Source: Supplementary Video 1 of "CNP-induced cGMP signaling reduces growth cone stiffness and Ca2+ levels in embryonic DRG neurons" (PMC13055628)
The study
The authors culture dorsal root ganglion (DRG) neurons from mouse embryos (explants, typically E12.5) and test what signalling by the peptide CNP, its cGMP-producing receptor Npr2 and the kinase cGKI does in growth cones, the motile structures at axon tips.

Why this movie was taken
It is part of the live imaging of cGMP. One living DRG neuron expresses cGi500, a FRET-based cGMP biosensor (read elsewhere in the paper as the CFP/YFP emission ratio); in this false-colour display a lighter colour means more cGMP. A glass pipette, drawn in red at lower right and labelled CNP, is positioned at the axon tip; 1 µM CNP is ejected at 20 hPa for 30 s. When ejection starts on the clock is not stated. Single panel; printed clock (h:m:s) runs from 00:00:00 to 00:04:30. Frame interval is not stated. Scale bar 20 µm. The exact mouse line and age for this cell are not given in the caption.

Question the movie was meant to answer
Does cGMP change in the neuron when CNP is applied locally at the axon tip, and if so, where and when?

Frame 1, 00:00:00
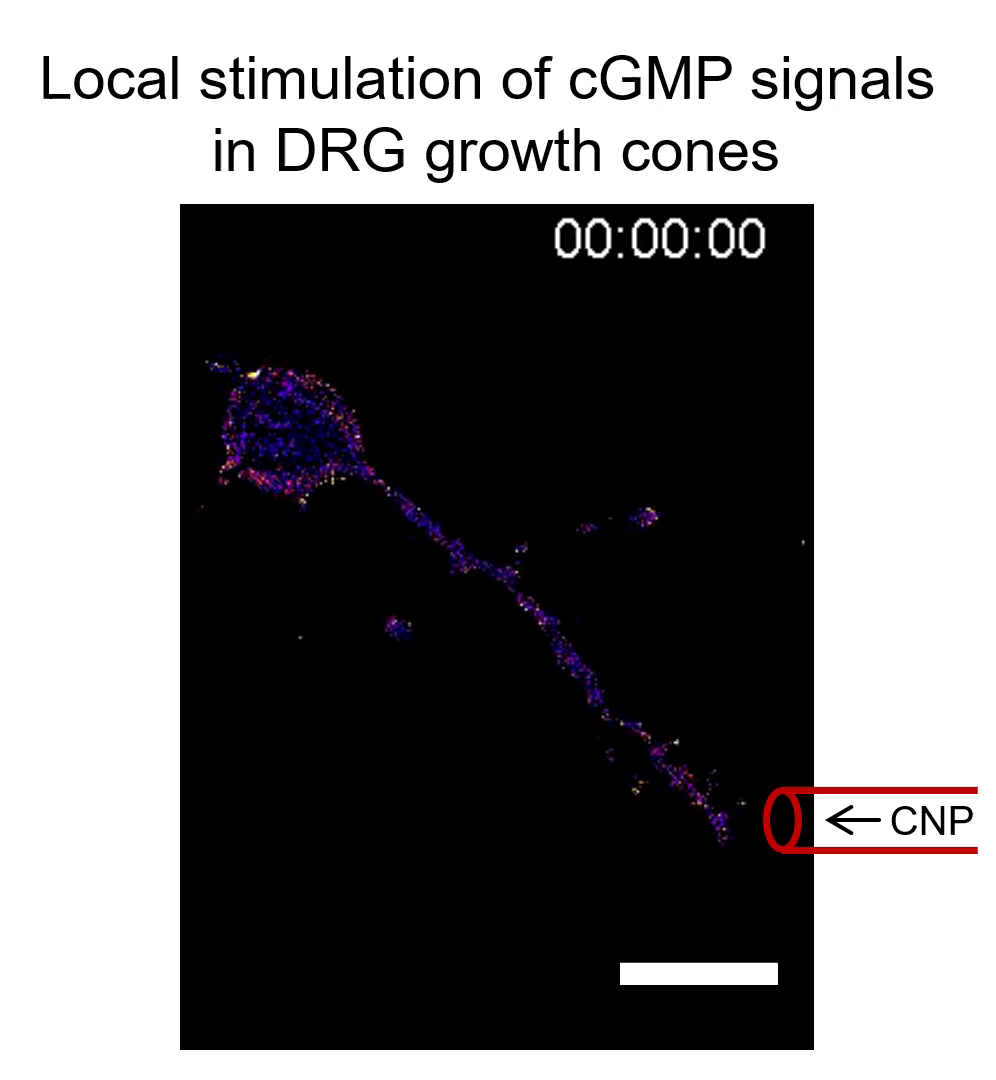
This embryonic sensory neuron appears to be at rest, with low cGMP from its roughly 17 µm cell body down a single axon of about 65 µm to the growth cone facing the CNP pipette. cGi500 reads low and much the same in the axon shaft and the tip, with no gradient toward the pipette. The lighter speckles along the edge of the soma and on the finest processes are probably ratio noise where little sensor is present, so I would not read them as cGMP beneath the membrane.

Other work shows that CNP binds the outside of Npr2, a membrane receptor whose intracellular guanylyl cyclase domain converts GTP to cGMP. cGMP then activates cGKI, while phosphodiesterases degrade it. In embryonic DRG neurons this pathway is needed for sensory axons to bifurcate as they enter the spinal cord. Growth cones steer by local cues, so it matters whether they carry working Npr2 themselves.

The pipette tests this by offering CNP at the tip. A rise starting there would point to local receptors, and later spread could reflect cGMP diffusing along the axon or CNP reaching more distant receptors. Because the start of ejection is not marked, this frame is only a provisional baseline.

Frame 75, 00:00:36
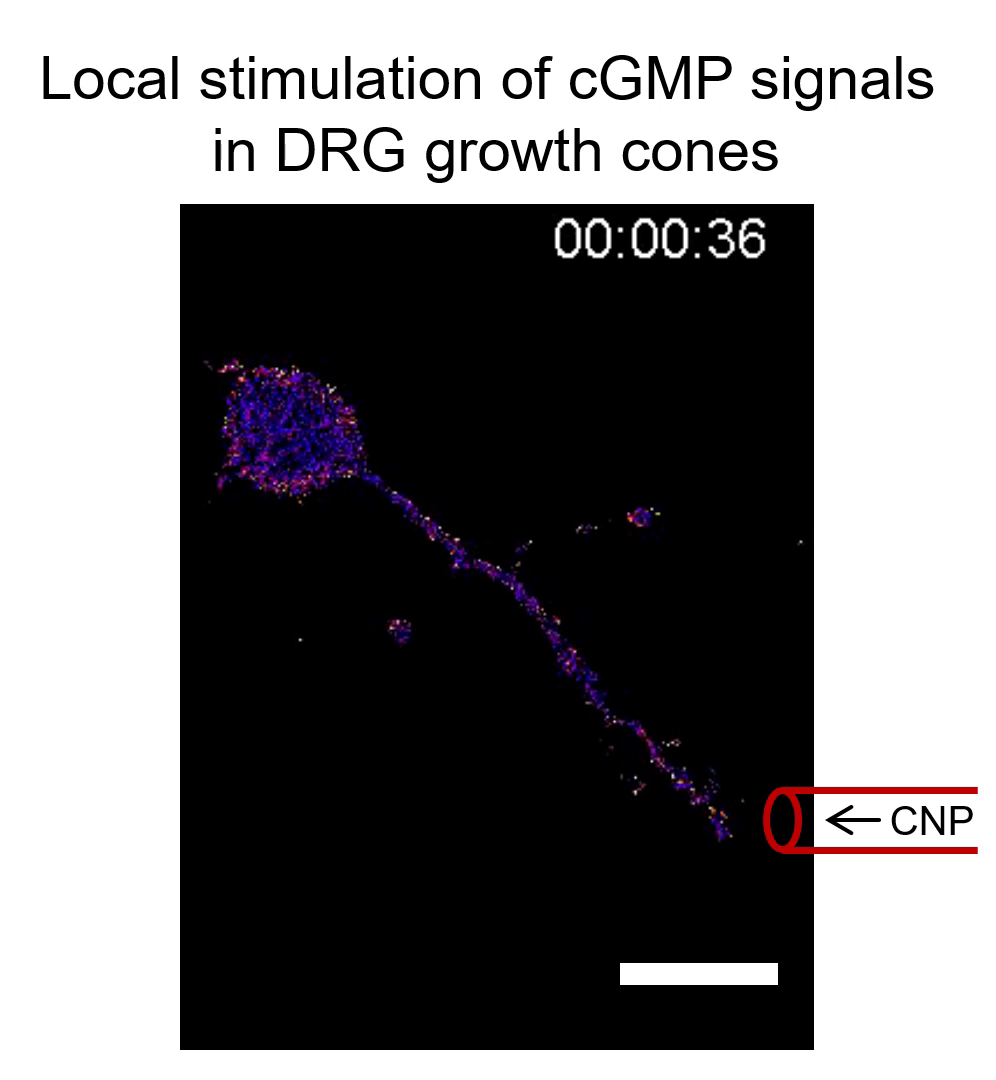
The neuron is still close to its resting cGMP level, with no rise beginning at the growth cone. Over these 36 s, light speckles come and go along the axon and at the tip without building up or travelling toward the cell body. Npr2 output, if any, therefore appears to remain balanced by phosphodiesterase activity.

The one sustained change is in the cell body, whose interior shifts slightly from its darkest readings to somewhat higher ones from about 12 s onward. With no matching rise at the tip or moving up the axon, this does not look like cGMP arriving from the growth cone. A small focus shift or drift in the sensor ratio is the more likely cause, though a weak somatic rise cannot be excluded.

Without a marked ejection time, the quiet tip could mean that CNP has not yet been released or that its response is still below detection. It is not evidence that the growth cone lacks Npr2.

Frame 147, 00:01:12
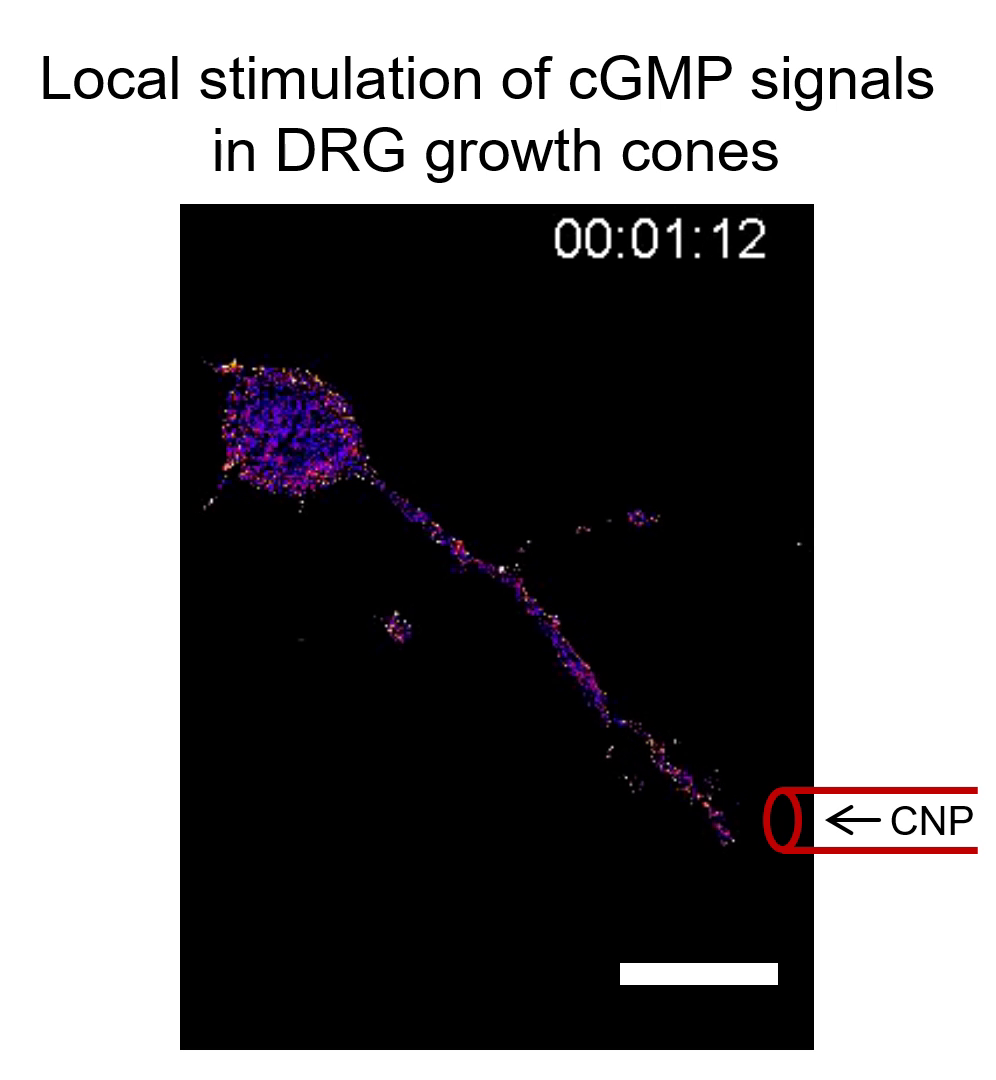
The neuron still shows no cGMP rise starting at the growth cone. In the last stretch of axon facing the pipette, cGi500 flickers between neighbouring frames without settling at a higher level, and no front of raised cGMP moves back along the shaft.

The cell body continues its slight upward creep, with more intermediate readings from about 00:00:54 onward. The axon shaft may share it weakly from about 00:01:00, but there its change barely exceeds the flicker. This continued creep makes the single small focus shift I suggested earlier less convincing. Slow sensor drift is probably the better explanation: bleaching of the YFP acceptor, for example, would raise CFP/YFP without any cGMP. A small genuine rise throughout the cell remains possible, but it would not point to receptors at the tip.

If CNP has already been released, Npr2 at the tip has not yet outpaced phosphodiesterases enough to be detected; if not, this is still baseline.

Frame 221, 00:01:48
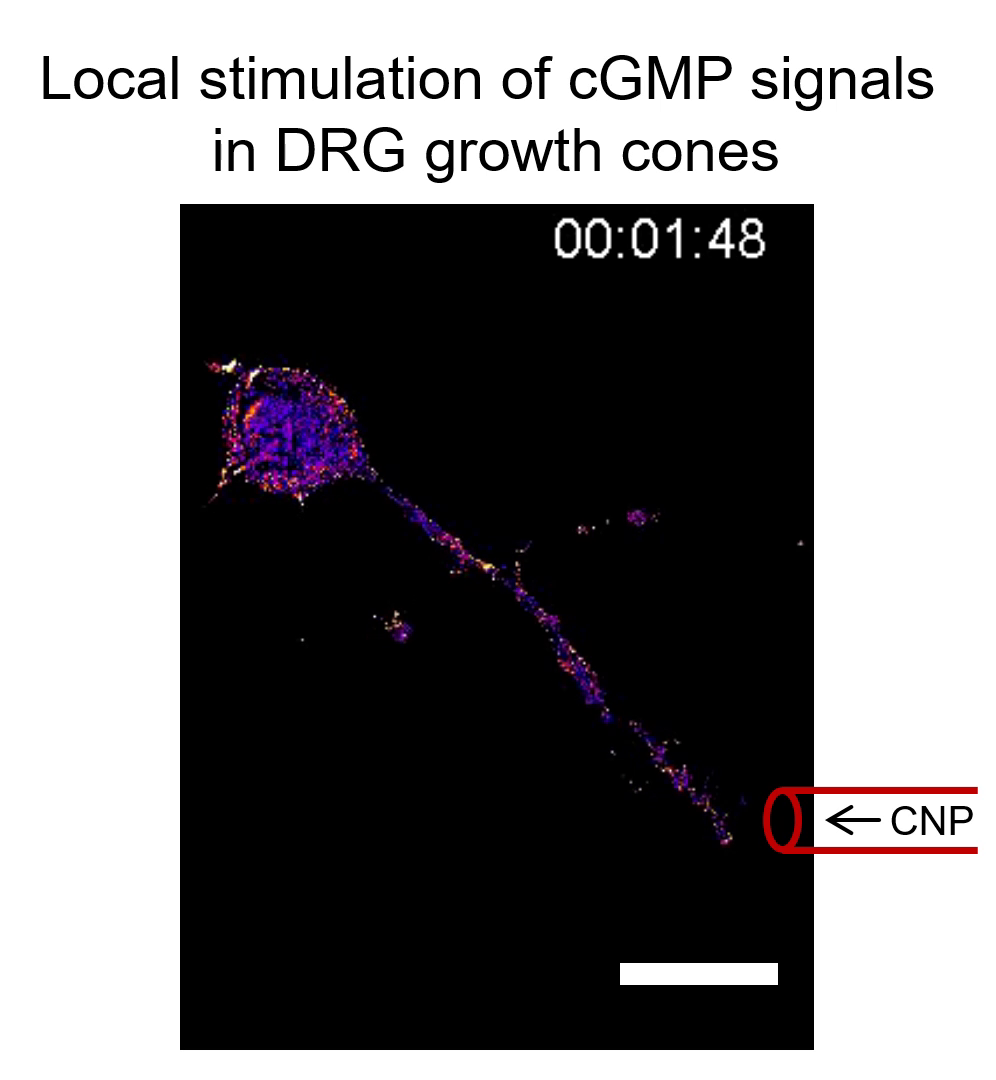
The growth cone still shows no sustained rise in cGMP. Readings along the last stretch of axon only flicker, and no front of raised cGMP travels back toward the cell body, so there is still no sign that Npr2 at the tip is outpacing phosphodiesterases.

What changes is on the far side of the cell body from the axon. The small process there reads persistently high from about 00:01:30, and a thin arc of high ratio takes shape just inside the soma from about 00:01:36, with a dark band forming outside it by 00:01:48. I doubt this is a cGMP pool: free cGMP should spread across a soma this size within seconds, whereas the arc stays narrow and the neighbouring cytoplasm stays low. More probably the soma or its process shifted slightly, leaving the CFP and YFP images mismatched at an edge.

The rest of the soma keeps climbing at the same slow, even rate as from the start, and the small fragment lying apart from the neuron nearer the soma climbs with it. A rise shared by something with no visible connection to the axon tip favours sensor drift over cGMP made in response to CNP.

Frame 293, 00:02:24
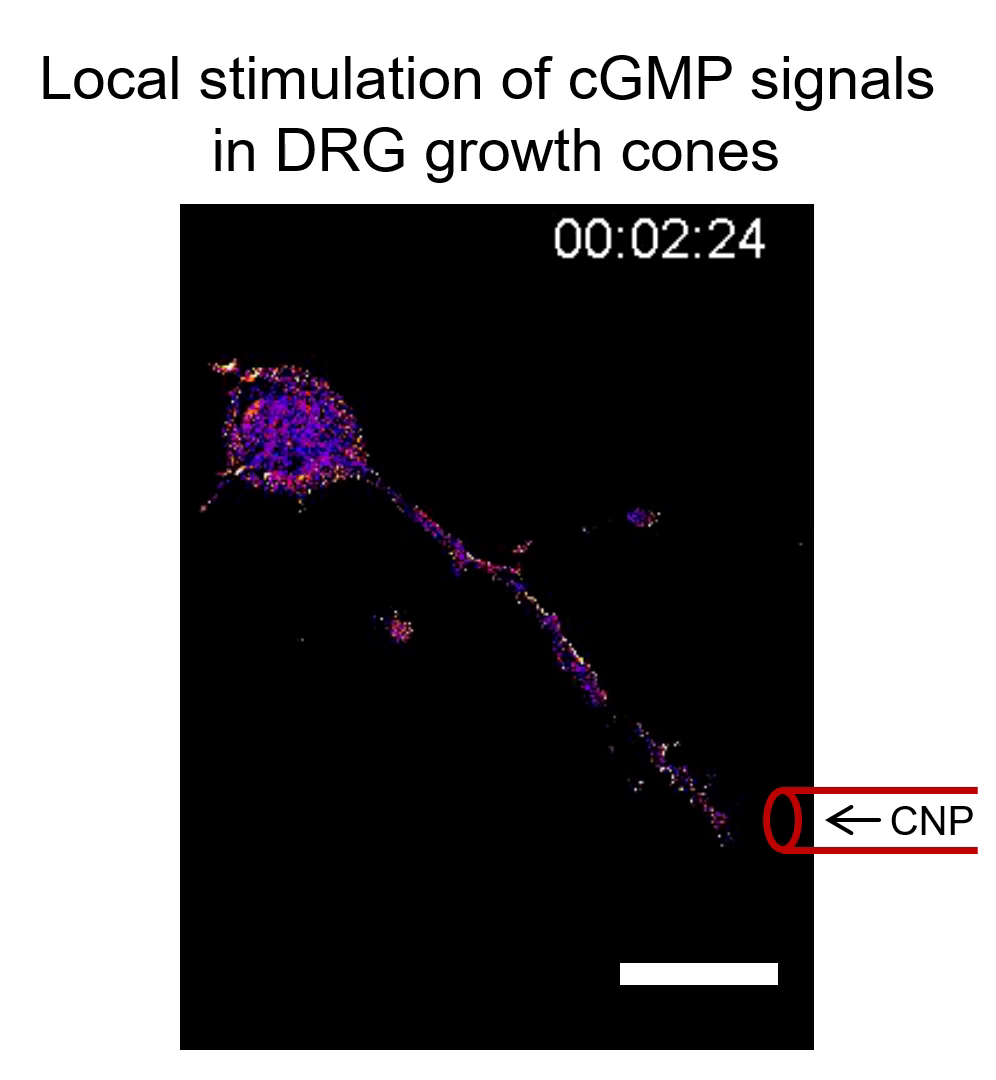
The neuron still shows no clear cGMP rise at the growth cone, so if CNP has reached it, Npr2 has yet to outpace the phosphodiesterases there. Higher readings appear in the last stretch of axon around 00:02:06 and 00:02:18 but don't persist from frame to frame, and no front travels back toward the soma.

The soma interior goes on climbing at its unchanged slow rate, while the axon nearest to it does not rise, so this isn't cGMP arriving from the growth cone. The detached fragment nearer the soma also reads clearly higher by 00:02:24, although the other changes less. Slow sensor drift therefore remains the best explanation; a weak genuine rise in the soma is not excluded.

The somatic arc stays narrow and in place, again favouring an edge mismatch over a cGMP pool.

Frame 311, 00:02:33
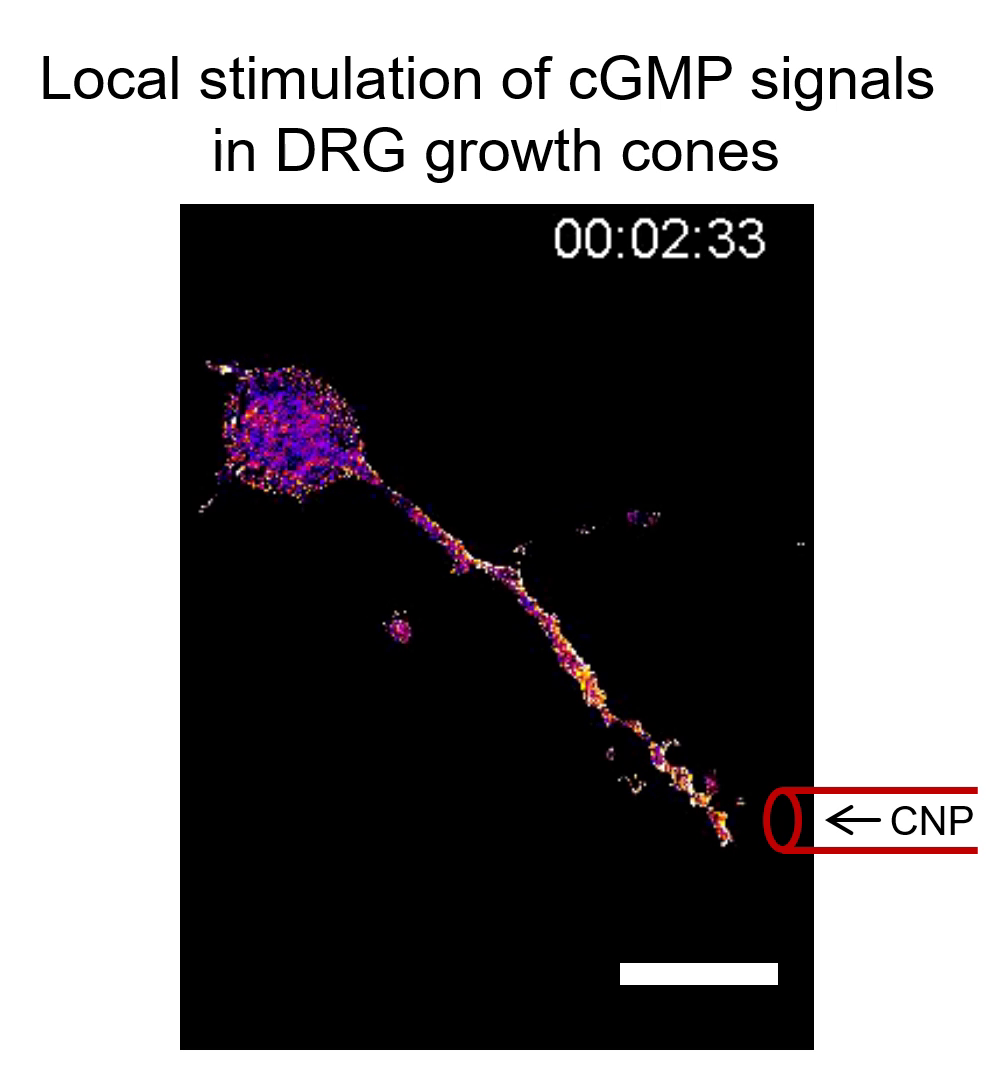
The neuron's cGMP now rises sharply, the first clear response in this movie, and the growth cone leads it. At 00:02:30 the last 17 µm or so of axon, growth cone included, already reads about twice its resting display level, above anything it reached earlier, while the swelling about 25 µm back has barely moved and the proximal axon and soma not at all. By 00:02:33 cGi500 reads high from the growth cone through the swelling and more moderately toward the soma, whose interior barely changes. Npr2 in the most distal axon is therefore probably the first to outpace the phosphodiesterases.

The detached fragments don't rise with the axon, which argues against sensor drift. The somatic arc breaks up at the same time, so a small movement or focus shift may contribute at edges, but would not easily explain a rise across the axon's width in this order.

CNP release probably began shortly before. The swelling follows within about 3 s, so CNP may be activating receptors along the shaft too, though cGMP diffusing from the tip could cover this distance in a few seconds. The soma's larger volume would dilute arriving cGMP. One frame cannot yet show whether the rise lasts.

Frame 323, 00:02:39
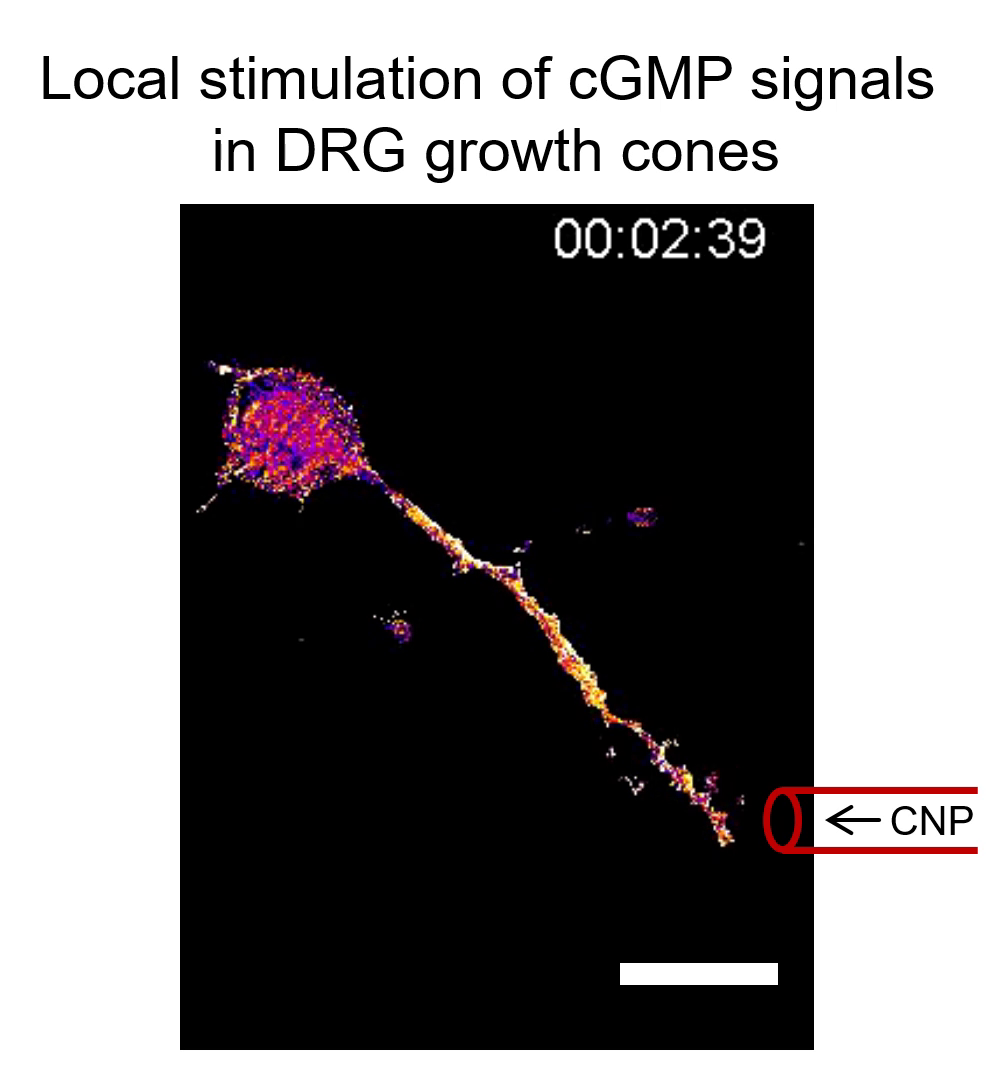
The neuron's cGMP response holds and sweeps from the distal axon to the cell body within about 6 s. At 00:02:33 the proximal axon read only moderately; by 00:02:36 it is clearly high, and by 00:02:39 nearly the whole shaft is high and the soma interior has risen to intermediate levels. The detached fragments show no comparable rise, so drift or a focus shift cannot easily explain this sequence.

cGMP made distally could diffuse this far in several seconds, but diffusion from the tip alone should leave a falling gradient. Instead, the growth cone, first to rise, holds level from 00:02:33 while the shaft climbs past it. Probably the ejected CNP also washes along the axon and activates Npr2 on the shaft, though sensor near-saturation, or under-reading in the very thin tip, could hide a gradient.

The soma's lag and weaker rise fit its large volume relative to membrane. Its interior rises evenly, with no gradient from the axon base, so its cGMP could come from the axon, from its own receptors or from both.

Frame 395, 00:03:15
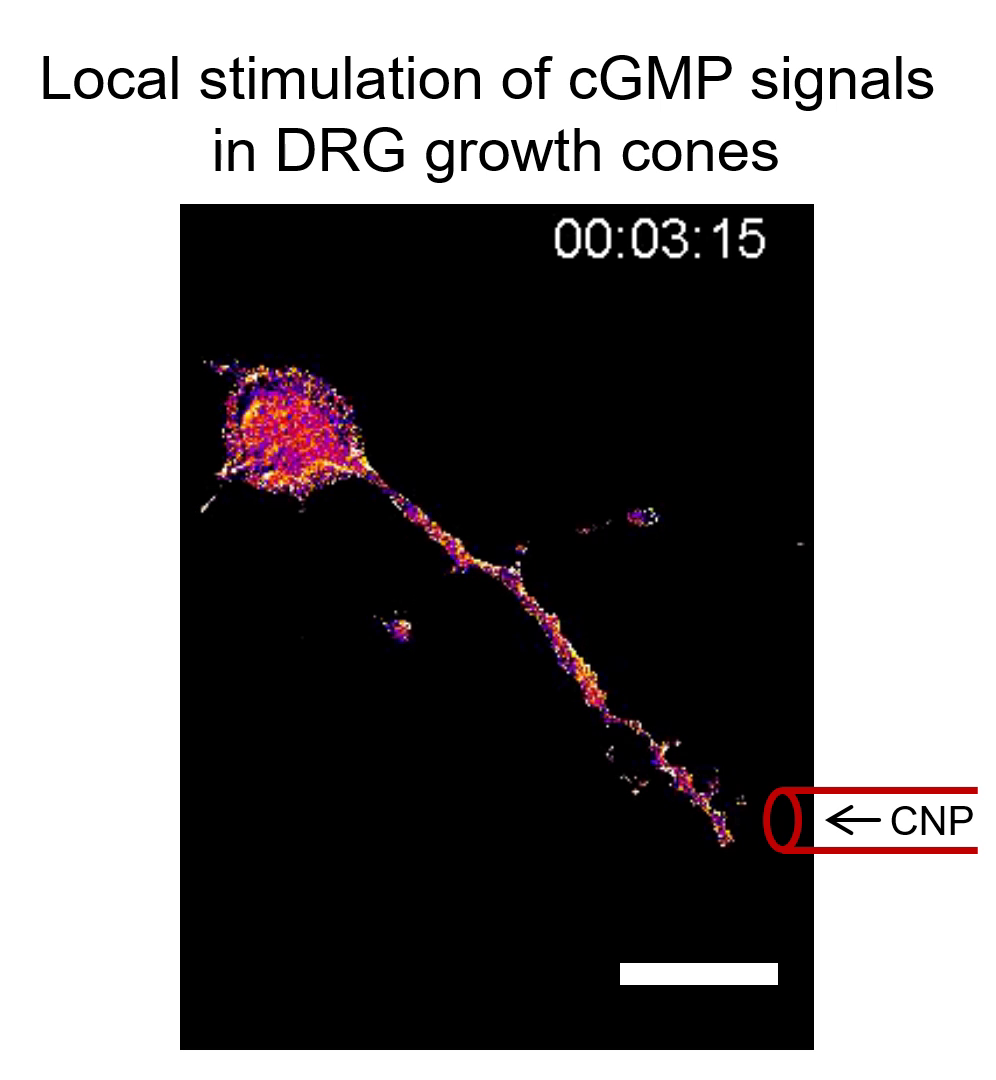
The axon is now clearing part of its cGMP while the cell body lags behind. The growth cone, first to rise, is among the first to fall: by 00:02:48 it has lost roughly 30% of its rise, whereas the distal swelling has lost little. The whole shaft drops clearly by 00:02:51 to 00:02:57 and then levels off, still about half its peak rise above rest. The soma is brightest around 00:02:45 to 00:02:51 and then loses about a quarter of its rise by 00:03:15, probably more beneath the upward drift seen before the response. It now reads about as high as the axon. This reversal makes a lasting sensor change an unlikely cause of the axonal response.

Breakdown is probably outpacing Npr2. In embryonic DRG neurons PDE2A is the phosphodiesterase that degrades CNP-induced cGMP [PMC5983660], and cGMP itself stimulates this enzyme. The fall starts only about 15 to 18 s after the first rise. If ejection began just before that rise, the 30 s pulse was still running, which would favour faster breakdown or Npr2 desensitization; if it began earlier, the pulse may simply have been ending.

The thin axon, with much membrane per volume, would fill quickly, whereas the soma may empty slowly through weaker degradation, continued synthesis or cGMP draining in from the axon. The narrow arcs at its edges reappear, so I judge it by its interior.

